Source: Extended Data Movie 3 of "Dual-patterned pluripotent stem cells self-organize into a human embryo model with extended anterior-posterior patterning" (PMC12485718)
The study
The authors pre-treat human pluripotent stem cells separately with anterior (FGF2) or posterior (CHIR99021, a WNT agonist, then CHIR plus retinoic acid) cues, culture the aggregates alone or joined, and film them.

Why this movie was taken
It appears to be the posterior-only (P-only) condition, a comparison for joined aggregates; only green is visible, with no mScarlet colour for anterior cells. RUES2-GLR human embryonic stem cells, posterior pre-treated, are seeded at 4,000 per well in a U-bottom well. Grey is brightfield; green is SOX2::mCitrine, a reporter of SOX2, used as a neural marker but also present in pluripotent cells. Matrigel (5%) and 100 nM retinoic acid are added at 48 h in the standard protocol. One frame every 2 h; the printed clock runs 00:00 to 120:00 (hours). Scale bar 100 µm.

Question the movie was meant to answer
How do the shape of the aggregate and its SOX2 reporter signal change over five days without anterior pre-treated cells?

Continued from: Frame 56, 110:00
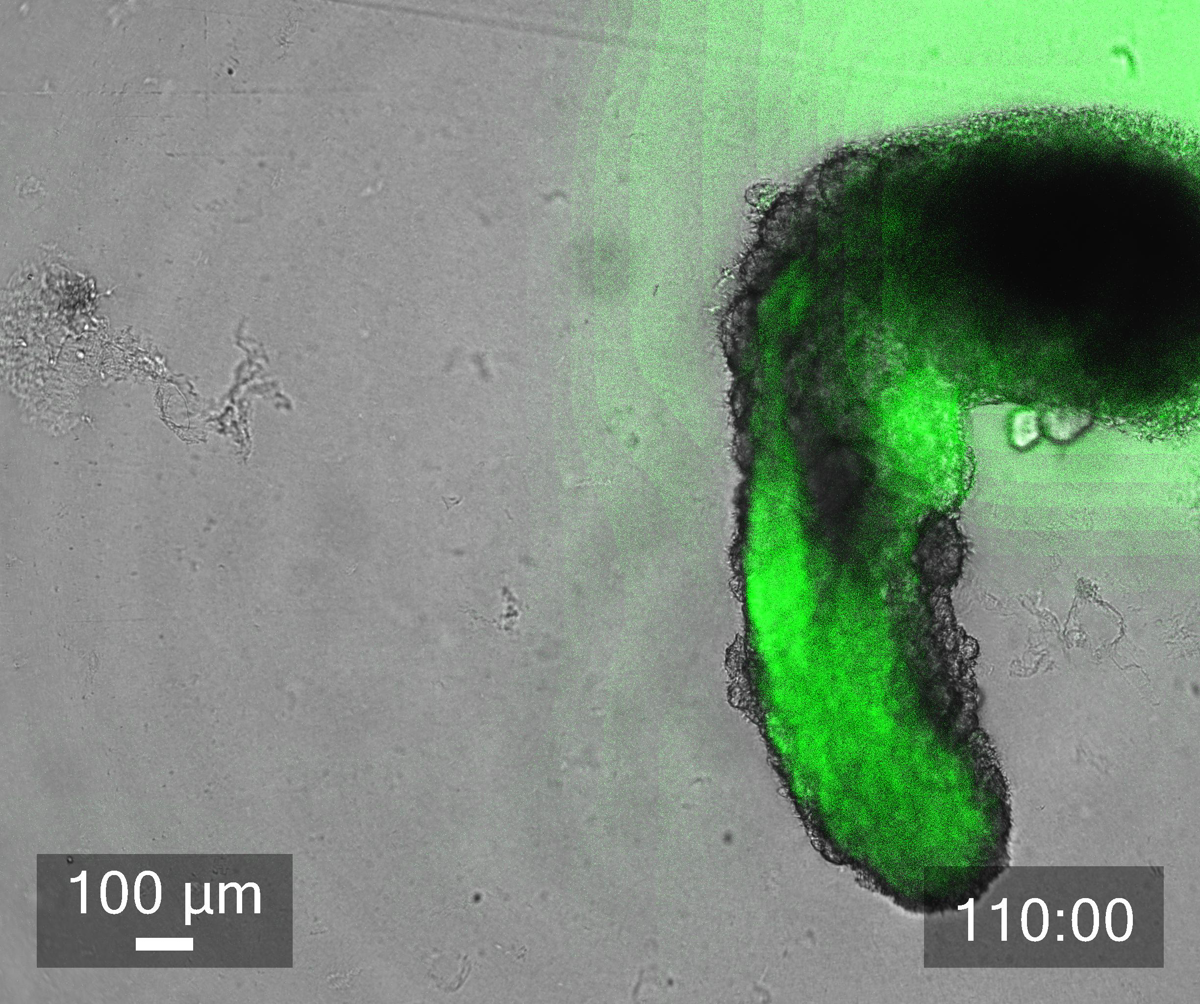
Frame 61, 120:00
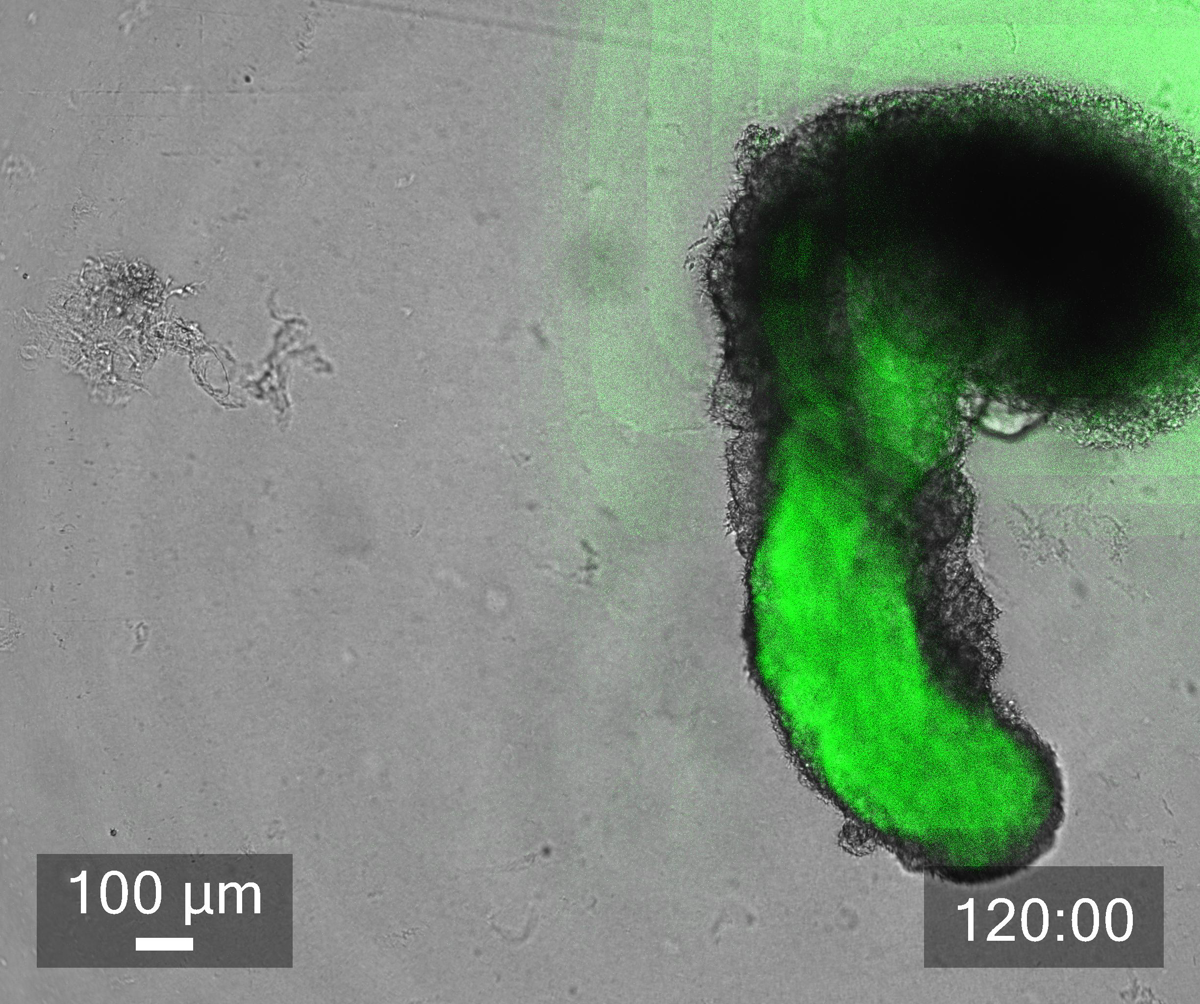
The posterior aggregate is consolidating its limb into a SOX2::mCitrine-rich core inside a reporter-poor coat. The distal core brightens until about 116:00 and then levels off, becoming more even and sharply bounded, consistent with neural or progenitor maturation, reporter accumulation or tighter sorting. The inner-bend patch dims, but the medium beside it fades over the same hours, so much of that fall is probably background; the coat thickening over the shoulder and neck may hide more signal, and loss of SOX2 there is not shown. The knot disappears as a discrete mass, leaving oblique dark streaks across the neck. Its cells may have spread, though rotation could contribute.

The bud at the inner bend becomes continuous with a thick, cobbled layer along the concave flank, perhaps mesenchyme, still without somite-like segments. The limb keeps curving that way, carrying its tip about 100 µm with little clear lengthening, which fits unequal growth or tension.

Matrix and small particles glide toward the tissue as one field while marks fixed to the well stay still. They move about 90–115 µm far from the limb and about 165 µm close to it. A looped strand on the concave side travels nearly 200 µm and reaches the limb by 118:00. The graded, inward motion strengthens the case that the tissue pulls on a soft gel, although the limb also shifts and fluid flow remains possible. Posterior cells alone thus form a bent, SOX2-positive outgrowth, but its fate remains unresolved.

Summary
Posterior pre-treated human stem cells assemble, grow and break symmetry without visible anterior partners. A loose cell pile compacts mostly within two hours and rounds to about 350 µm by 16:00, probably through cadherin adhesion and actomyosin tension. Growth, likely driven by proliferation, makes it an ovoid by 24:00–26:00, and projected area rises by nearly 60% more by 42:00. A flank bulge appears from about 30:00 and becomes a lobe by 48:00. Matrix-like strands appear at 50:00, probably marking the Matrigel and retinoic acid addition. The lobe then extends into a limb, about 450 µm long at 56:00 and 750 µm at 68:00, at fairly constant width, which suggests axial growth or cell rearrangement. After 82:00 the tip itself advances less, but the limb still lengthens to 98:00 as its base draws back, more on the outer flank than the inner, and it bends from about 100:00. A dense inner knot pales and is gone as a discrete mass by 120:00. SOX2::mCitrine, patchy at 56:00–82:00, strengthens distally from about 88:00, levels off near 116:00 and ends as a continuous core inside a cobbled, reporter-poor coat.

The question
The movie answers this partly. Shape is clear: the posterior aggregate goes from pile (00:00) to ovoid (26:00), lobed body with an extending limb (56:00), long limb (82:00) and bent limb (120:00). Anterior cells are therefore not needed for elongation, if this is indeed P-only. Companion movies of the set fit that reading. An mScarlet-only, presumably anterior-only, aggregate stays a ball and forms no limb through 120:00, although the same strands appear at 50:00. A joined one is longer earlier (about 560 µm at 24:00 and 930 µm at 48:00, against 480 and 715 µm here), with SOX2 signal at the end away from the main mScarlet ball. Anterior partners may thus advance or straighten the axis, but one aggregate each, differing in size, cannot prove it. The SOX2 signal here is convincing only late: patchy in the limb at 82:00, strong and sharply bounded in its distal half at 120:00. Shifting background obscures the earlier level; its abrupt change at 26:00 also occurs in the joined movie, so the apparent loss then is probably not biological. The dense body, partly out of view, stays unreadable, so total SOX2 cannot be tracked. SOX2 alone cannot separate neural from progenitor tissue.

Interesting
1. The bulge precedes the scheduled Matrigel and retinoic acid, so symmetry breaking may be intrinsic to WNT-primed cells, with the additions supporting later growth. In human gastruloids, Matrigel increases elongation, and an early retinoic acid pulse followed by retinoic acid with Matrigel gives SOX2-positive neural-tube-like tissue (PMC11469962). Confidence is fairly high for the timing, lower for the cause, since rotation alters the view. Omit each addition, and image a TBXT (primitive-streak and neuromesodermal marker) reporter with SOX2 in 3D.

2. The limb bends toward the flank where the reporter-poor coat is thickest, after its outer flank has lengthened more than its inner one (82:00–98:00). The coat may be mesoderm or mesenchyme pulling on, or growing more slowly than, a neural core. The association is clear at 120:00, the mechanism speculative, and the coat may hide SOX2-positive cells. Stain sections for TBX6, PAX6 and laminin, cut the coat by laser, and inhibit myosin.

3. Matrix and particles glide toward the tissue as one field, about 90–115 µm far from the limb and about 165–195 µm close to it (110:00–120:00), while fixed marks stay still. The aggregate may pull on a soft matrix network. Confidence is moderate, since the limb also shifts and fluid flow could carry particles. Embed beads, map displacement, and check whether blebbistatin stops it.

